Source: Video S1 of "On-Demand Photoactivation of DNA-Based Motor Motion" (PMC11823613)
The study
The authors build synthetic motors, 5 µm silica beads coated with DNA "legs", that are meant to roll over a gold-coated glass chip carrying RNA "fuel". Legs can pair with single-stranded RNA, and the enzyme RNase H cuts RNA paired with DNA. Here the fuel is covered by photocleavable RNA blocking strands, designed to come off under UV light (375 nm). There are no cells in this system.

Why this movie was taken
It is the no-UV (0% activation) condition, recorded after RNase H was added. Left: brightfield, showing the beads. Centre: Cy3 fluorescence from the RNA fuel; the blocking strand carries a quencher (BHQ2), so Cy3 is designed to brighten where blockers leave, and to be lost where fuel is cut. Right: the two channels merged, Cy3 in red. 100× objective, one frame every 10 s for 30 min; the printed clock is min:s. A scale bar is drawn at lower right, but its length is not stated for this movie.

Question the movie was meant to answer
How do the beads behave, and does the Cy3 signal change, when the chip has not been exposed to UV?

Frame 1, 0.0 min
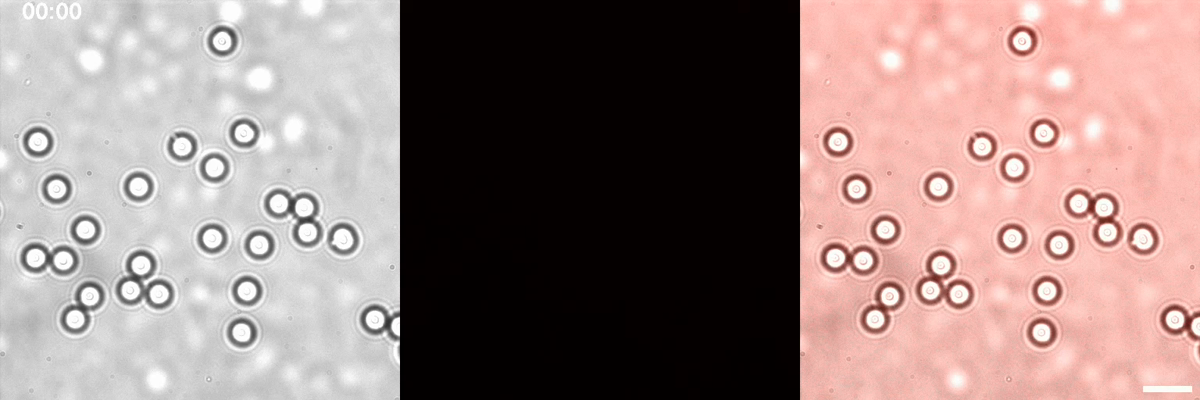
The system is a synthetic burnt-bridge motor. Each silica bead carries many DNA legs, which normally pair with single-stranded RNA fuel on the gold. RNase H then cuts the RNA in those DNA–RNA hybrids, freeing the legs to bind fresh fuel next to the spent patch. Repeated binding and cutting biases the bead to roll away from fuel it has consumed. Here RNA blockers cover the fuel, so legs should find few binding sites. Because the fuel–blocker duplex is RNA–RNA, RNase H should also leave it largely intact. The no-UV condition tests whether this lock holds: leaky blocking could let beads tether or roll, whereas a tight lock should leave them only passive, thermal motion.

At the start, about 25 beads lie in focus near the chip, most of them single and some touching in pairs or small groups. Dense silica settles by gravity, so one frame cannot separate tethered beads from beads merely resting there. The Cy3 panel is uniformly dark, without bright patches or depleted tracks, as expected if BHQ2 quenches the fuel. Sparse fuel or the display scaling could look the same, and the merge's even tint probably reflects different scaling rather than unblocked fuel.

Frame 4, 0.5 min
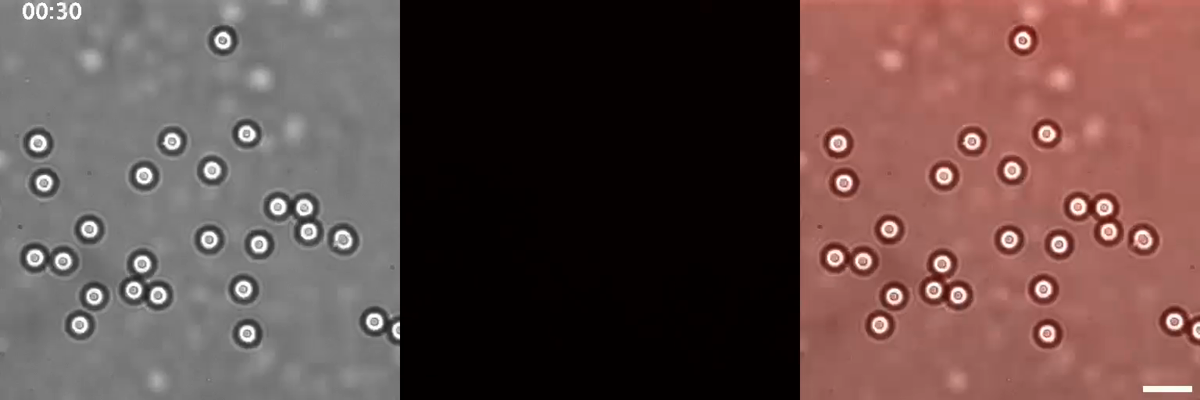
The beads are jiggling on the chip, some quite loosely, with no sign yet of fuel-driven travel. Three single beads shift by roughly a third to half a bead diameter in 30 s, in different directions, so a common flow or stage drift is unlikely. A 5 µm bead diffusing freely near a surface would typically cover about 2 µm in that time, so thermal motion alone could explain these moves. Two of them mostly kept their heading, but three 10-s steps are too few to show directed rolling.

Most other beads jitter within a fraction of their diameter, and the topmost one barely moves. These may be held by a few leaky leg–fuel bonds, by nonspecific sticking or by neighbours; a small displacement could also be chance. One touching pair drifts slightly apart, so not all contacts are fixed.

Cy3 shows neither brightening nor tracks, giving no evidence of unblocking or cutting; the merge's brightness follows the brightfield flicker.

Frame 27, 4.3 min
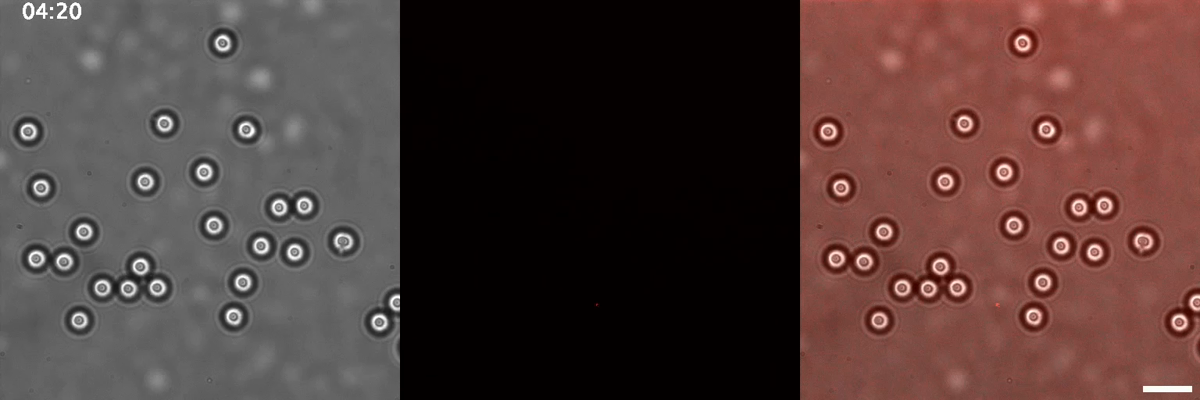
The mobile beads are still wandering at random, as expected if the blockers keep the fuel locked. The most mobile ones end only about one diameter (4.4–4.8 µm) from where they were almost four minutes earlier, and some double back. The bead that left the right-hand trio moved away, came partway back, then moved off again. The bead at upper left of centre first edged one way, then swung back past its start. Free diffusion near a wall would give up to about 5 µm in this time, so these moves need no enzyme-driven push. Reversals alone are weak evidence, though, since a motor that runs into spent fuel can also turn.

The topmost bead, the rightmost bead, the left-hand touching pair and one central bead barely move throughout, making chance an unlikely explanation. They are probably stuck, either nonspecifically or by a few leg–fuel bonds; Cy3 cannot tell which. A speck on the rightmost bead's rim shifts from its side to below, so that bead can turn without travelling. Another bead drifts into a neighbouring cluster without needing attraction.

Cy3 shows no tracks or patches. A lone speck away from any bead, seen only at 4.3 min, is probably noise or a passing particle.

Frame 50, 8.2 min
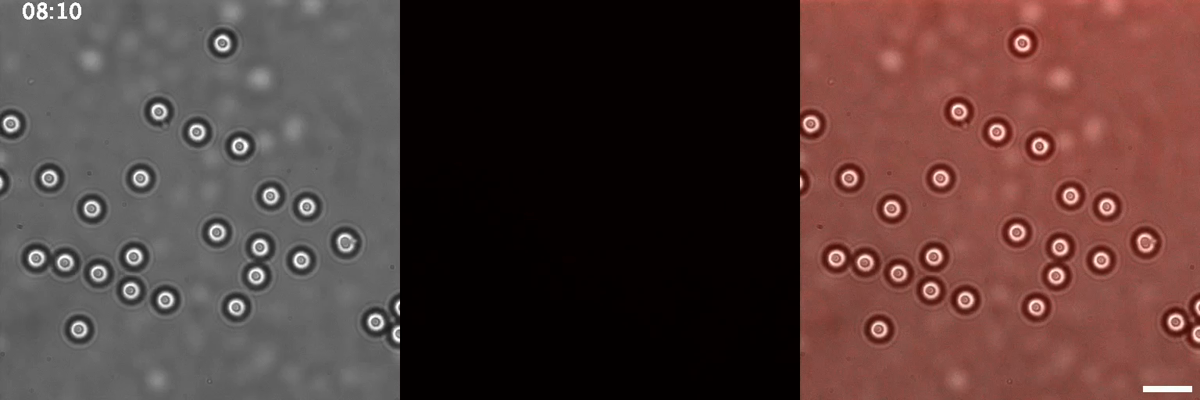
The mobile beads still look passive rather than fuel-driven, although one goes unusually far. The farthest mover first went up and partly back, then travelled about 1.3 diameters mostly in one direction, ending between two beads above it. Its net 1.7 diameters (8.4 µm) exceeds what chance alone would often produce among about twenty beads in this time. One long run with a partial return does not make it a motor. A weak shared drift the same way may have helped, because the other mobile beads lean slightly in that direction. A bead near the rightmost single bead went out about half a diameter and came back.

Contacts are reversible. The lower-left cluster loosened, and the right-hand pair separated, touched again and parted, so any attraction between these beads is weak.

The topmost bead, the left-hand touching pair and one central bead still have not moved and are probably stuck to the chip. Leaky leg–fuel bonds or nonspecific adhesion would look alike.

Cy3 shows no lasting brightening or tracks. The lone speck is gone, which fits noise or a passing particle.

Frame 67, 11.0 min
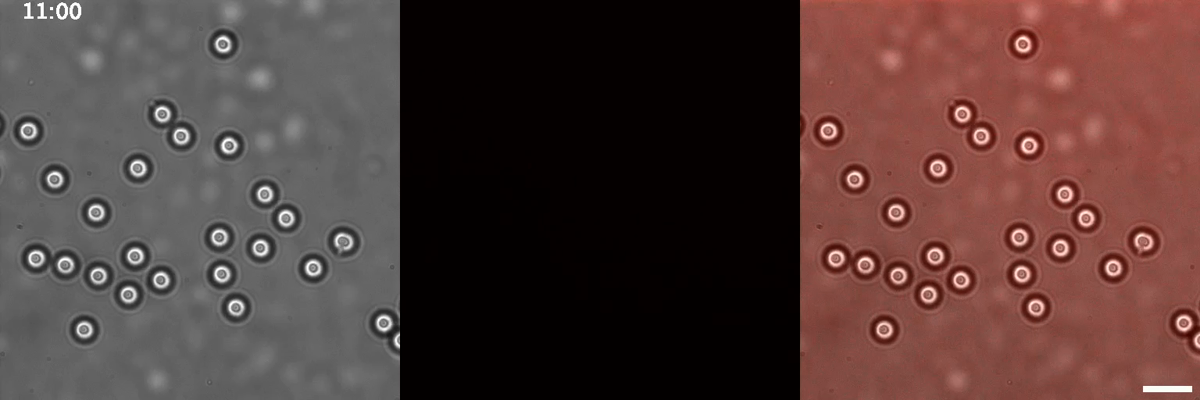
Two beads now turn on the spot while most of the others diffuse, which suggests a hold at a small contact rather than over a broad patch. The rightmost bead barely travels, yet the speck on its rim sweeps about two-thirds of a turn, from its side over the top and round to below, staying near the rim. If the speck is attached, the bead is swivelling about an axis roughly upright to the chip. The upper-left bead of the upper pair, which also carries a mark, swivels over half a turn and meanwhile stops wandering, ending within a few tenths of a micrometre of one spot. It has probably just been caught, by surface sticking or a few leaky leg–fuel bonds.

Among free beads, the farthest mover travels about 1.4 diameters (7 µm) in 170 s, mostly in one direction, while its lower neighbour shifts about half a diameter and comes back. That is at the upper end of diffusion for one bead among many. It touches that neighbour and leaves, and another pair meets near 10.5 min and is apart by 11.0 min.

The topmost bead, left-hand pair and one central bead remain in place.

Cy3 stays dark beneath mobile and stationary beads alike, giving no evidence of unblocking; in so dark a channel, slight cutting could go unseen.

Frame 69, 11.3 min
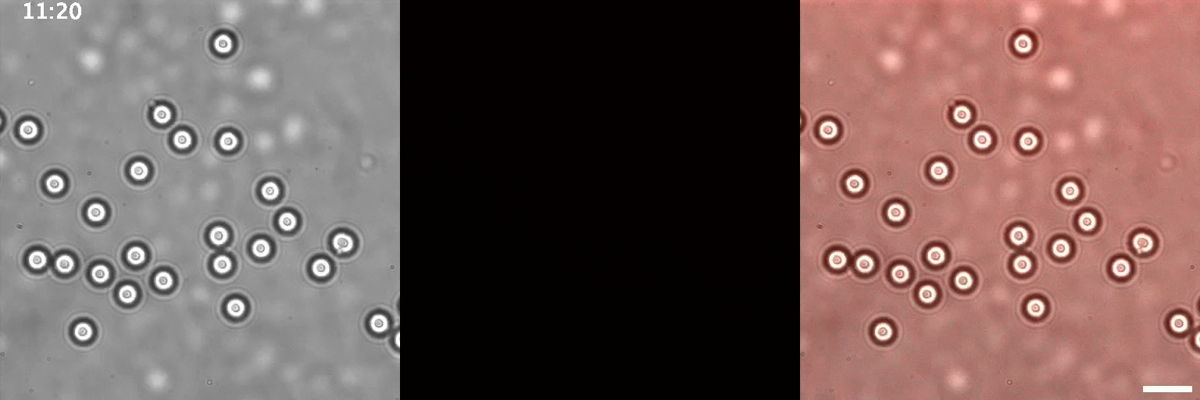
The free beads continue to drift thermally, and 20 s brings no sign of the rolling that unlocked fuel would support. In the central vertical pair, the lower bead climbs about 0.4 diameter (2 µm) and almost meets its nearly still partner. The bead below the rightmost single bead moves nearly a third of a diameter (1.5 µm) sideways and closes on that neighbour. Free diffusion near the chip would typically give somewhat more than 1 µm in this time, so moves of this size are unremarkable as the largest among about 20 free beads, and neither approach requires attraction or enzyme-driven motion. The lowest bead on the left shifts and comes back within the interval, and a bead at the right-hand edge moves inward, opposite to the one approaching the rightmost bead, so no strong shared flow is carrying them.

The topmost bead, left-hand pair and upper-left bead of the upper pair stay essentially in place. The speck on the rightmost bead remains below it, so its swivelling has paused. Cy3 stays dark, giving no evidence that blockers have left; the merge again only follows brightfield flicker.

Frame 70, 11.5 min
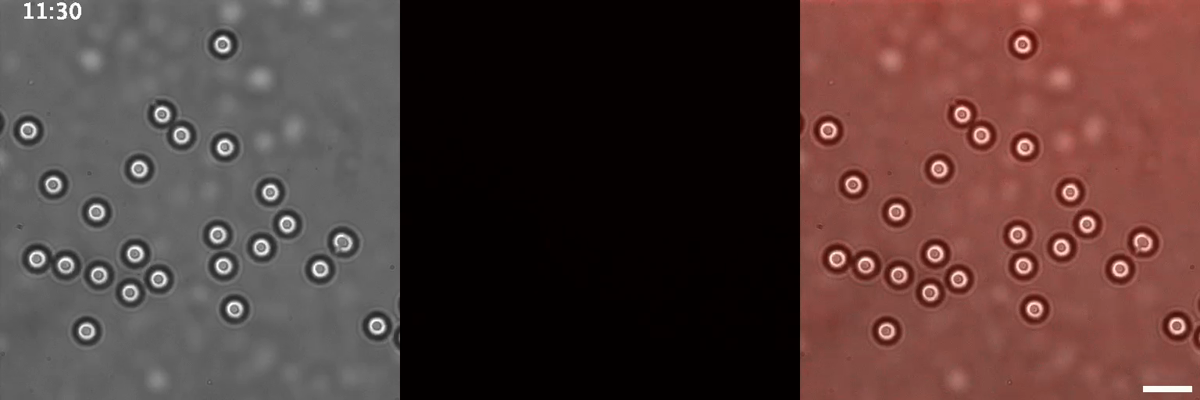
The free beads are still jostling thermally, and these 10 s show no fuel-driven rolling. The largest step, by the bead below and right of the upper pair, is about a quarter diameter (roughly 1.3 µm), close to what free diffusion near the chip gives in this time. Its neighbour in the upper pair moves the other way, closing onto a partner that stays put, so neither flow nor stage drift explains both moves. In the lower-left cluster two beads draw closer, while the central vertical pair that had nearly met at 11.3 min opens slightly. Neighbours thus still approach and separate within seconds, without lasting adhesion.

The topmost bead and left-hand pair remain almost stationary, still consistent with nonspecific sticking or a few leaky leg–fuel bonds.

Cy3 stays dark around all the beads, giving no evidence that blockers have left. The dimmer brightfield also dulls the bead centres, so that is not evidence of beads changing height.

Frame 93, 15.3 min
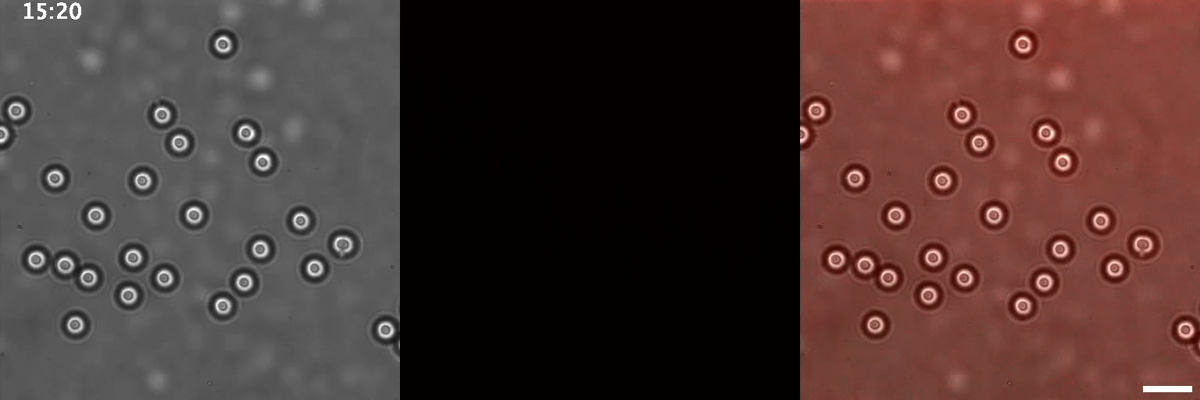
The beads have split into two populations, freely diffusing and held, and neither is rolling on fuel. The central vertical pair drifted apart, one bead up and to the left and the other down and to the right, by a little over one diameter each. Two upper-right beads moved about as far, converged to contact by 14.7 min and were slightly apart by 15.3 min. One diameter in nearly four minutes is about what free diffusion near the chip gives.

The topmost bead, left-hand pair, upper bead of the upper pair, rightmost single bead and one central bead stayed almost fixed. So many still beads are unlikely by chance. Their holds differ in stiffness. The marked upper bead swung back and forth through some 70° while staying in place, then seemed to stop turning at about 15.0 min, as if further contacts had tightened its hold. The rightmost bead still swivels. If RNase H is active, it should cut leaky leg–fuel bonds and release or advance such beads, so nonspecific sticking now seems likelier, though unproven.

Cy3 remains dark, with no brightening or tracks.

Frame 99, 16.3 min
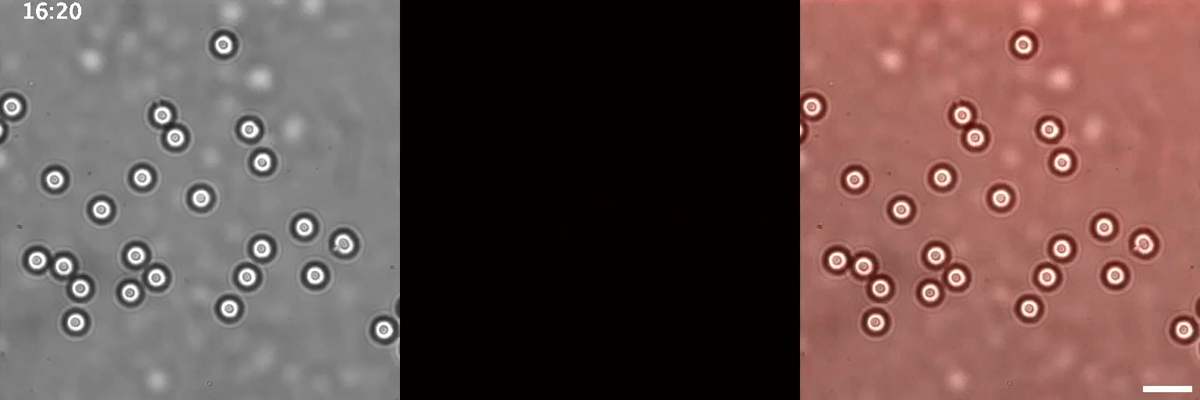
Most beads keep diffusing, while one held bead has now become rigidly attached. The mark on the upper bead of the upper pair, which had been swinging, stays at one angle to within a few degrees all minute, so this bead neither travels nor turns. It probably gained additional bonds or a wider contact with the chip. The speck on the rightmost bead instead moves about 60° from below to lower left, so that bead still swivels on a looser hold.

Among free beads, the lone bead below the gap between the two upper pairs goes farthest, about 0.7 diameter (3.7 µm), edging upward over most of the minute. That is more than typical free diffusion, but unremarkable as the largest move among about 25 beads. In the lower-left chain, the end bead stays almost still for 40 s, then shifts half a diameter (2.5 µm) between 16.0 and 16.2 min and stops again. It may have escaped a brief hold, though an occasional 10-s thermal step can be that large. At lower right, one bead leaves its lower neighbour and closes on the upper one.

The topmost bead and left-hand pair remain fixed. Cy3 shows only fleeting, noise-level spots, giving no evidence of unblocking or cutting.

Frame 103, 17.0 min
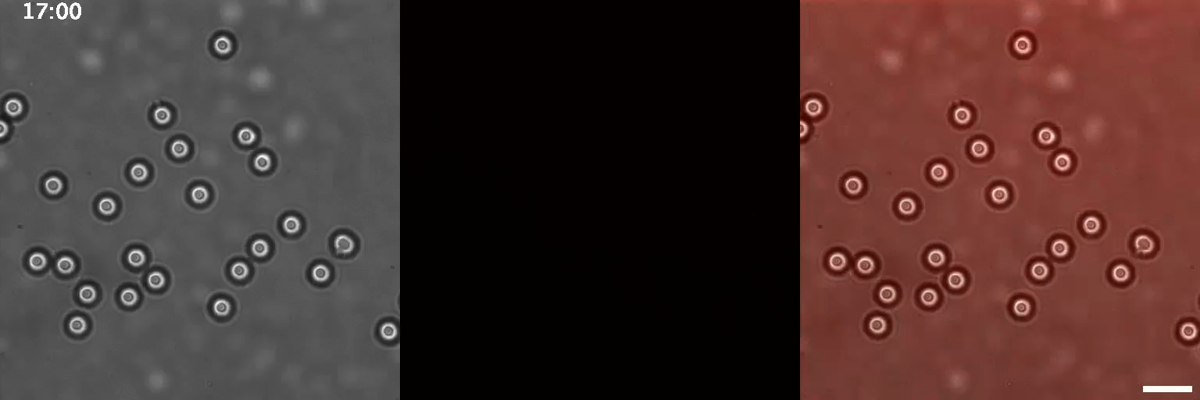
The beads keep diffusing next to ones held on the chip, and this interval suggests that the hold is between bead and glass rather than between beads. In the upper pair, the lower bead leaves its motionless partner by nearly half a diameter. At lower right, a mobile bead meets a fixed neighbour by 16.7 min and is slightly apart again by 17.0 min, without shifting it. DNA-coated, negatively charged beads should have little affinity for one another; in related bead-on-chip work DNA coats repel, and uncoated silica beads stick at once [PMC12670994]. A thin spot in the coat could therefore make a bead stick.

The farthest mover, just left of the rightmost bead, goes about half a diameter (2.6 µm), 2 µm of it between 16.5 and 16.7 min, and then almost stops. The jump is large but possible thermally; the sudden stillness may mean that the bead has been caught. One bead in the lower-left cluster shifts sideways and returns.

The topmost and rightmost beads stay in place. Cy3 shows no lasting brightening or tracks, so there is still no evidence of unblocking.

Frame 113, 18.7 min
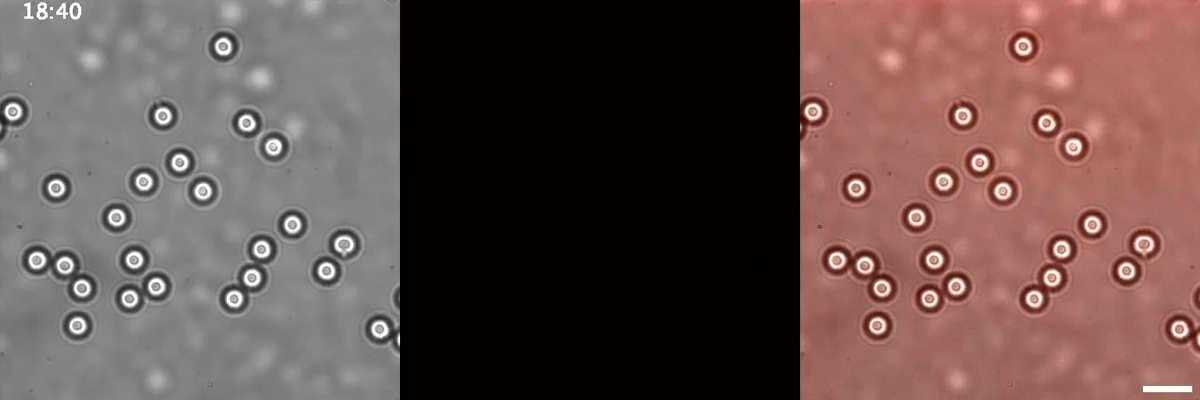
The beads keep diffusing beside held ones, and one more bead now looks caught. The bead just left of the rightmost one, which had wandered until 16.7 min, stays within about 0.2 µm of one spot for the whole 100 s. This is as still as beads held since the start, so surface sticking or a few leaky leg–fuel bonds can evidently take hold at any time.

The lower bead of the upper-right pair goes farthest, about 0.8 diameter (3.9 µm) with backward steps, as free diffusion near the chip would give. The lowest bead on the left moves about a third of a diameter sideways by 18.2 min and is back by 18.7 min. The bead that left the upper pair drifts half a diameter farther by 17.5 min, then slows, but still jitters more than the held beads. The lowest of the central beads advances, backs up and then approaches its neighbour.

The speck on the rightmost bead returns from lower left to below. If attached, it shows the bead swivelling under a loose hold, not rolling.

The topmost bead and left-hand pair stay put. Cy3 shows no lasting brightening or tracks, so the blockers still appear to hold.

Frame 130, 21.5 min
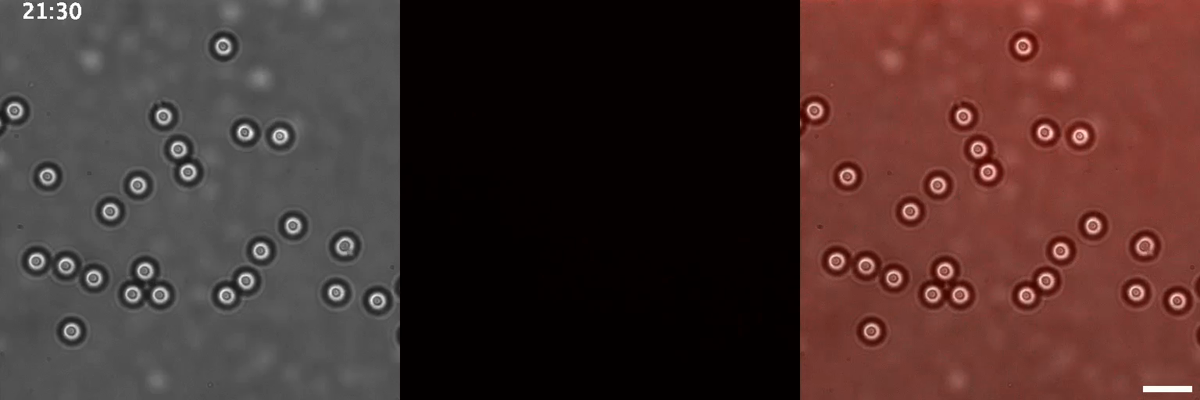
The beads remain split between freely diffusing and held, and what moves looks thermal rather than fuel-driven. The lowest right-hand bead goes farthest, about 1.2 diameters (6 µm) in 170 s, mostly between 19.2 and 20.5 min before it slows. The bead below the rightmost one shifts nearly a diameter the opposite way, so the two approach. Both distances are near the free-diffusion range, and the opposing directions argue against a strong flow.

The bead that had left the upper pair moves sideways, back, then half a diameter toward its old partner. Another bead joins it by 21.0 min, and three lower central beads close into a triangle by 21.5 min; chance encounters suffice for both.

The topmost bead, left-hand pair, upper bead of the upper pair and the central bead held since the start stay fixed. The bead just left of the rightmost one also stays in place all interval, so its capture was not a pause. The rightmost bead's speck shifts from below to lower right as it swivels.

Cy3 shows no lasting brightening or tracks; the merge's deeper tint accompanies dimming brightfield, so it is not evidence of unblocking.

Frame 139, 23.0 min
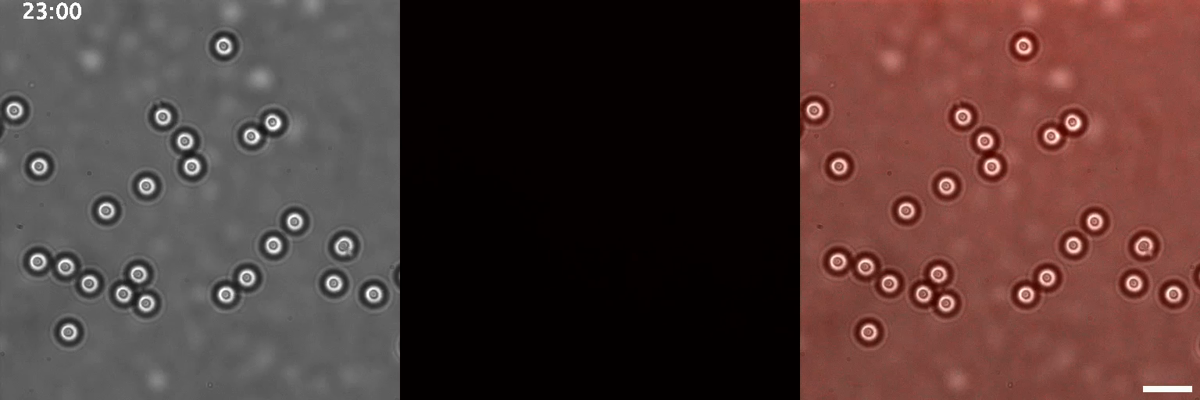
Two held beads come loose in this interval, showing that the hold on the chip can be reversible. The central bead near the middle of the lower right-hand chain had not moved since the recording began. At about 22.3 min it starts to wander, covering 2.8 µm by 23.0 min. It first heads toward the bead just left of the rightmost one, which had been held since 16.7 min, and comes close to it at 22.8 min. That second bead then starts moving too, by about 0.8 µm. A bump may have helped free it, but the coincidence could be chance. RNase H cutting a few leaky leg–fuel bonds would give such releases, and so would weak nonspecific contacts letting go. Once free, neither bead makes a run that needs a motor.

The farthest moves are about 0.65 diameter (3.3 µm), within the free-diffusion range. The right bead of the upper-right pair heads left, back right, then left again to touch its partner by 23.0 min. The bead that left the upper pair and its newer neighbour part and then touch again by 22.7 min, and the central triangle stays close, opening on one side.

The topmost bead, upper bead of the upper pair and rightmost bead stay fixed. Cy3 remains dark, so there is still no evidence of unblocking or cutting.

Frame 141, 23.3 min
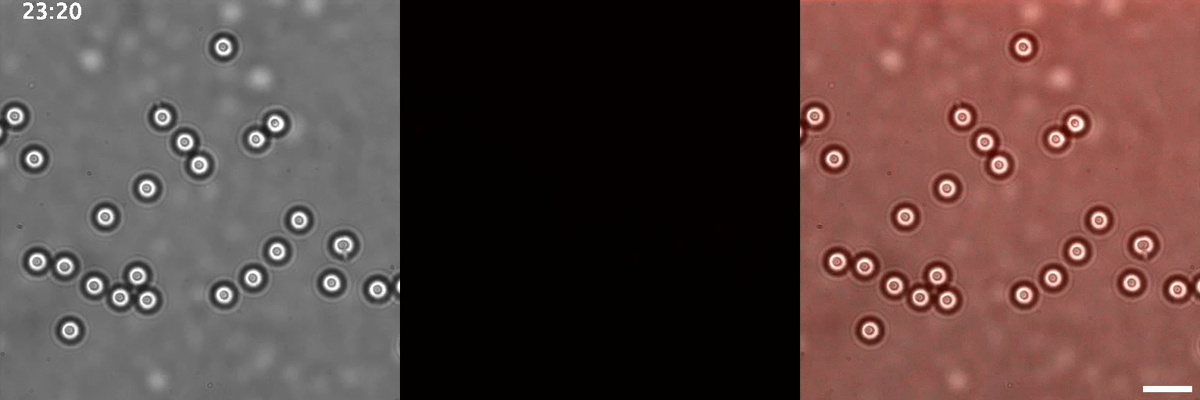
The beads keep diffusing beside held ones, and no fuel-driven rolling appears in these 20 s. The second bead down at the left edge goes farthest, about a third of a diameter (1.8 µm), which is what free diffusion near the chip would give. The bead above it moves down while it moves up, so flow does not carry them. The two recently released beads in the right-hand chain now shift by up to about 1.5 µm, like ordinary free beads.

Contacts shift without locking. At upper right, the left bead of the pair slides slightly around its partner, and the lowest bead of the upper pair's group does the same around its neighbour, mostly in the last 10 s. The lower central pair parts, and the triangle loosens as its left bead moves away, toward an approaching chain bead. That supports slow diffusion of near neighbours over adhesion.

The topmost bead and upper bead of the upper pair stay fixed. The rightmost bead's speck moves from lower right to below as the bead swivels in place. Cy3 stays dark, giving no evidence of unblocking.

